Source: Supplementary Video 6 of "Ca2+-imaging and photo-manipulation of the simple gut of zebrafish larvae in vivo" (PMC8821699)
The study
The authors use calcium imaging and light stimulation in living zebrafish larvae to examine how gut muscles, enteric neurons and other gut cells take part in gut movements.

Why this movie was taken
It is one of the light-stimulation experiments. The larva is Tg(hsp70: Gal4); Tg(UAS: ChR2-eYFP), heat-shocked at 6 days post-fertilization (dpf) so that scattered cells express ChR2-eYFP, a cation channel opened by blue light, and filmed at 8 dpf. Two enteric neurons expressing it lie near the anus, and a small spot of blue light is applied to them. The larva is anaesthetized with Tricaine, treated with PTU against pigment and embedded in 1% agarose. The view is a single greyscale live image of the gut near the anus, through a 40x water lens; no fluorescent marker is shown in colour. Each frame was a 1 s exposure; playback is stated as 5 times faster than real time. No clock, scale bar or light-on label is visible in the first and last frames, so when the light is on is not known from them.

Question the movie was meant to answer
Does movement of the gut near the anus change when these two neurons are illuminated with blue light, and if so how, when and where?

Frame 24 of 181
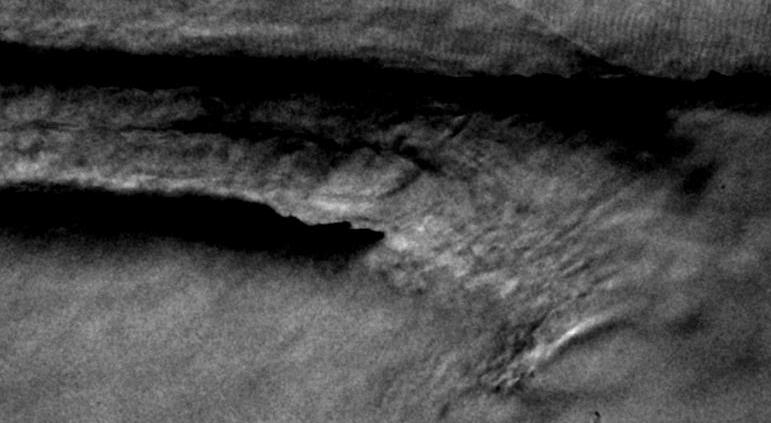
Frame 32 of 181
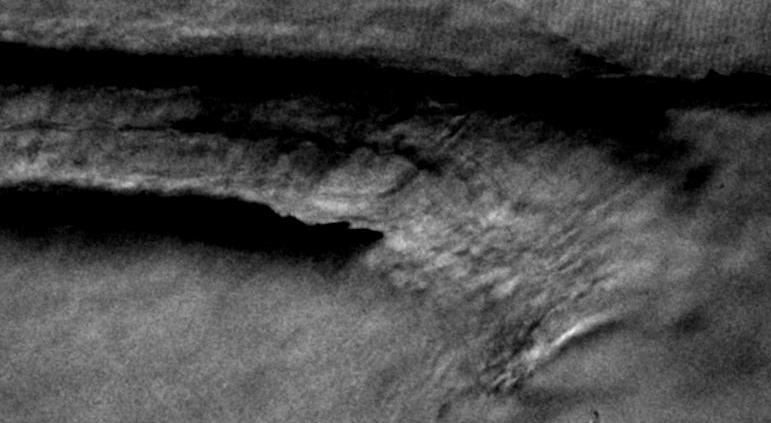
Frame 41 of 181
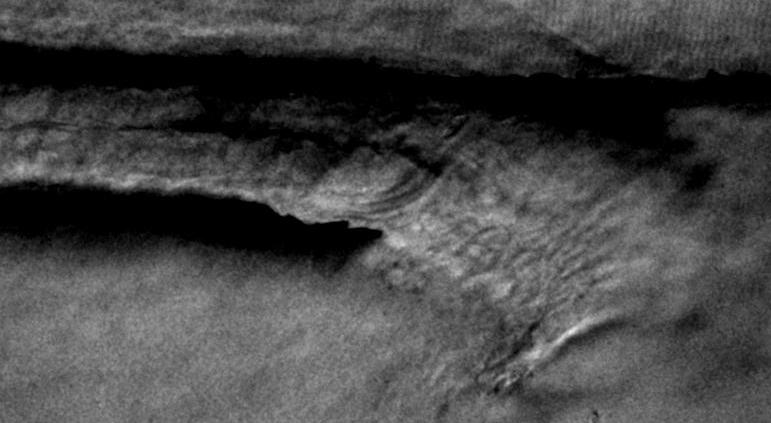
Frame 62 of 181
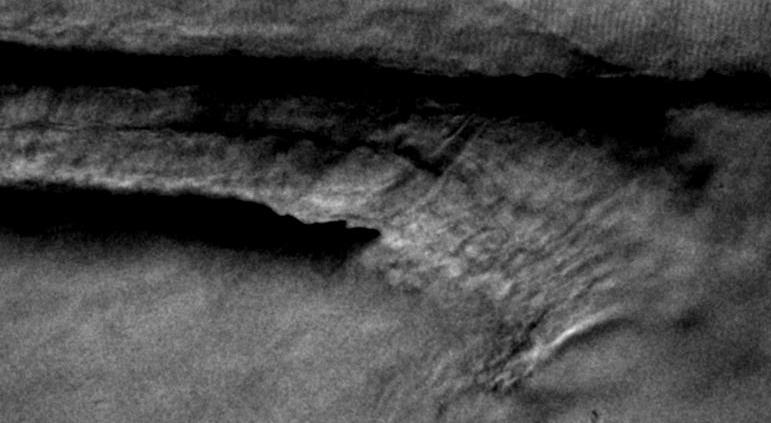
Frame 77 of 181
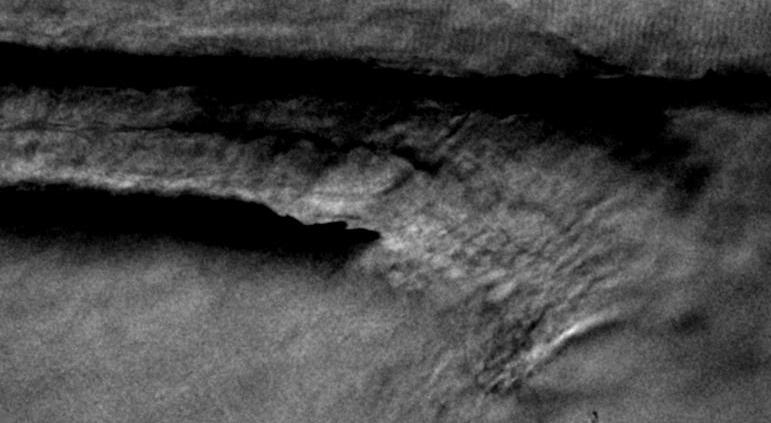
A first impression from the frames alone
A sharp functional border: the bend twitches while its anal neighbour is arrested. Seen in frames: folds form at the bend at 41, 57, 61-62, 125, 135 and 146 while the distal folds do not move. In the dark both sites can be active together (91-93, 103-104, about 168). Inference: the two neurons reach muscle only locally or in the anal direction, as in a descending inhibitory pathway. A short projection or a border between separate muscle or pacemaker domains at the bend would look the same.

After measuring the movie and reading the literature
The "twitching gut bend" is probably passing blood
In this one larva, the lines that seemed to show gut muscle still twitching beside the light-arrested gut are more likely blood cells streaking through a thin vessel, because the gut tissue next to them does not move when they appear and is quieter, not livelier, in both light periods.

The first reader saw folds form at the gut bend while the wall on its anal side stood still under blue light, and inferred a sharp functional border. The flashes are real. In this one larva, the border is not supported.

The limits come first. There is one movie with two light periods, no blood or vessel marker, and no resolved flow direction. The same band was not seen in the two other opened movies that show the bend. That the flashes are blood is therefore an inference.

Light periods can be read from the image at frames 32-61 and 121-149, matching Fig. 6p. The strongest flashes under light are at frames 39, 41, 43, 44, 57, 125, 135 and 146. Mapping all frame-to-frame change places them on one narrow continuous band, which follows the ventral gut margin and then sweeps dorsally across the bend. Along it, dark streaks lie parallel to its course, at the bend and far oral of it. If they were muscle folds, adjacent tissue should move when they appear. It does not: at three bend sites displacement in the eight strongest streak frames was 0.16-0.18 px, against 0.26-0.32 px in the other lit frames. Published vessels that join the dorsal and ventral gut, or posterior gut and aorta, would fit the course.

With the band masked out, bend tissue was quieter in both light periods than in all three dark periods, at three of three sites, two oral and one anal of the band. No 27-frame dark window was as quiet (0 of 40 overlapping windows). At (365,170) the sequence was 0.675, 0.256 (light), 0.530, 0.308 (light), 0.557 px; at the distal focus 0.841, 0.293, 1.178, 0.255, 0.730. The first reader named falling bend movement in light as what would refute the idea, though over many trials; here there are two.

Some measurements lean the other way. Bend streaks were somewhat commoner in light by the strict count (5/55 against 3/118 frames, p=0.11), though not by the lenient one (9/55 against 18/118, p=0.83), and oral streaks were rarer. Shift tests at the bend sites gave p below 0.01, 0.04 and 0.08. Frame memory of the band depended on the method. Even static trunk dipped about 10% in light, so only the larger falls count.

The paper reports the local arrest and proposes inhibitory neurons, plotting only a line inside the lit circle. What remains is modest: bend tissue is quieted too, whether by nerves or because the arrested distal gut stops tugging on it. Motion measurements at this bend should mask the band.

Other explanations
1. Real muscle folds with a functional border (about 6%). For: lines are real; strict streak count trends up in light (5/55 v 3/118, p=0.11). Against: similar streaks 100-400 px away along the ventral margin; adjacent tissue no more displaced in the 8 strongest streak frames; bend tissue quieter in 2 of 2 light periods.
2. Other moving material in a narrow duct or cavity, for example fluid, cilia or free cells (about 12%). For: same path and streaks would result; no marker; not seen in 2 other bend movies. Against: published vessels already supply a fitting course. Not excluded.
3. Drift, camera or compression artefact (about 2%). Against: fixed anatomical path after registration.
4. Passive quieting of the bend because the distal gut stops pulling. Compatible with 1-2 and with the main reading; the fall is graded and strongest distally. Cannot be separated here from direct inhibition.

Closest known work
Nearest for the arrest: PMC8821699 (opened), same movie; reports local arrest. Left as new: only that bend tissue just oral of the band is also quieter in 2 of 2 light periods, cause unknown.
Nearest for the band: PMC4689221 (opened): gut wrapped by subintestinal vein, supraintestinal artery and interconnecting vessels by 5.5-7.5 dpf, dorsoventral flow in the latter at 3.5 dpf. Same: a layout that fits. Differs: fluorescent vessels, no gut movement.
PMC13511000 (opened): lumenised posterior gut artery-aorta connection by about 83-84 hpf. Same: a vessel joins posterior gut to the axis. Differs: younger larvae; not matched to this band.
PMC6515552 (not opened; search abstract only): nitrergic neurons in descending inhibition.

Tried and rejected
Flow direction from space-time lag: not significant (p=0.38). Strict streak counter (Z>4 over 25 px): too insensitive, 6 bend frames of 167; replaced by a percentile measure at three thresholds. Displacement windows overlapping the band mixed two signals; repeated with the band masked. Skeletal stripe period 7.2 px did not fit 20 or 50 um for the Fig. 6l bar, so lengths stay in pixels. Same band in other movies: not found. Frame-memory contrast depends on method and is not relied on. Tests that cannot be run here: vessel marker, faster filming, lighting each neuron alone, blocking distal movement without light.

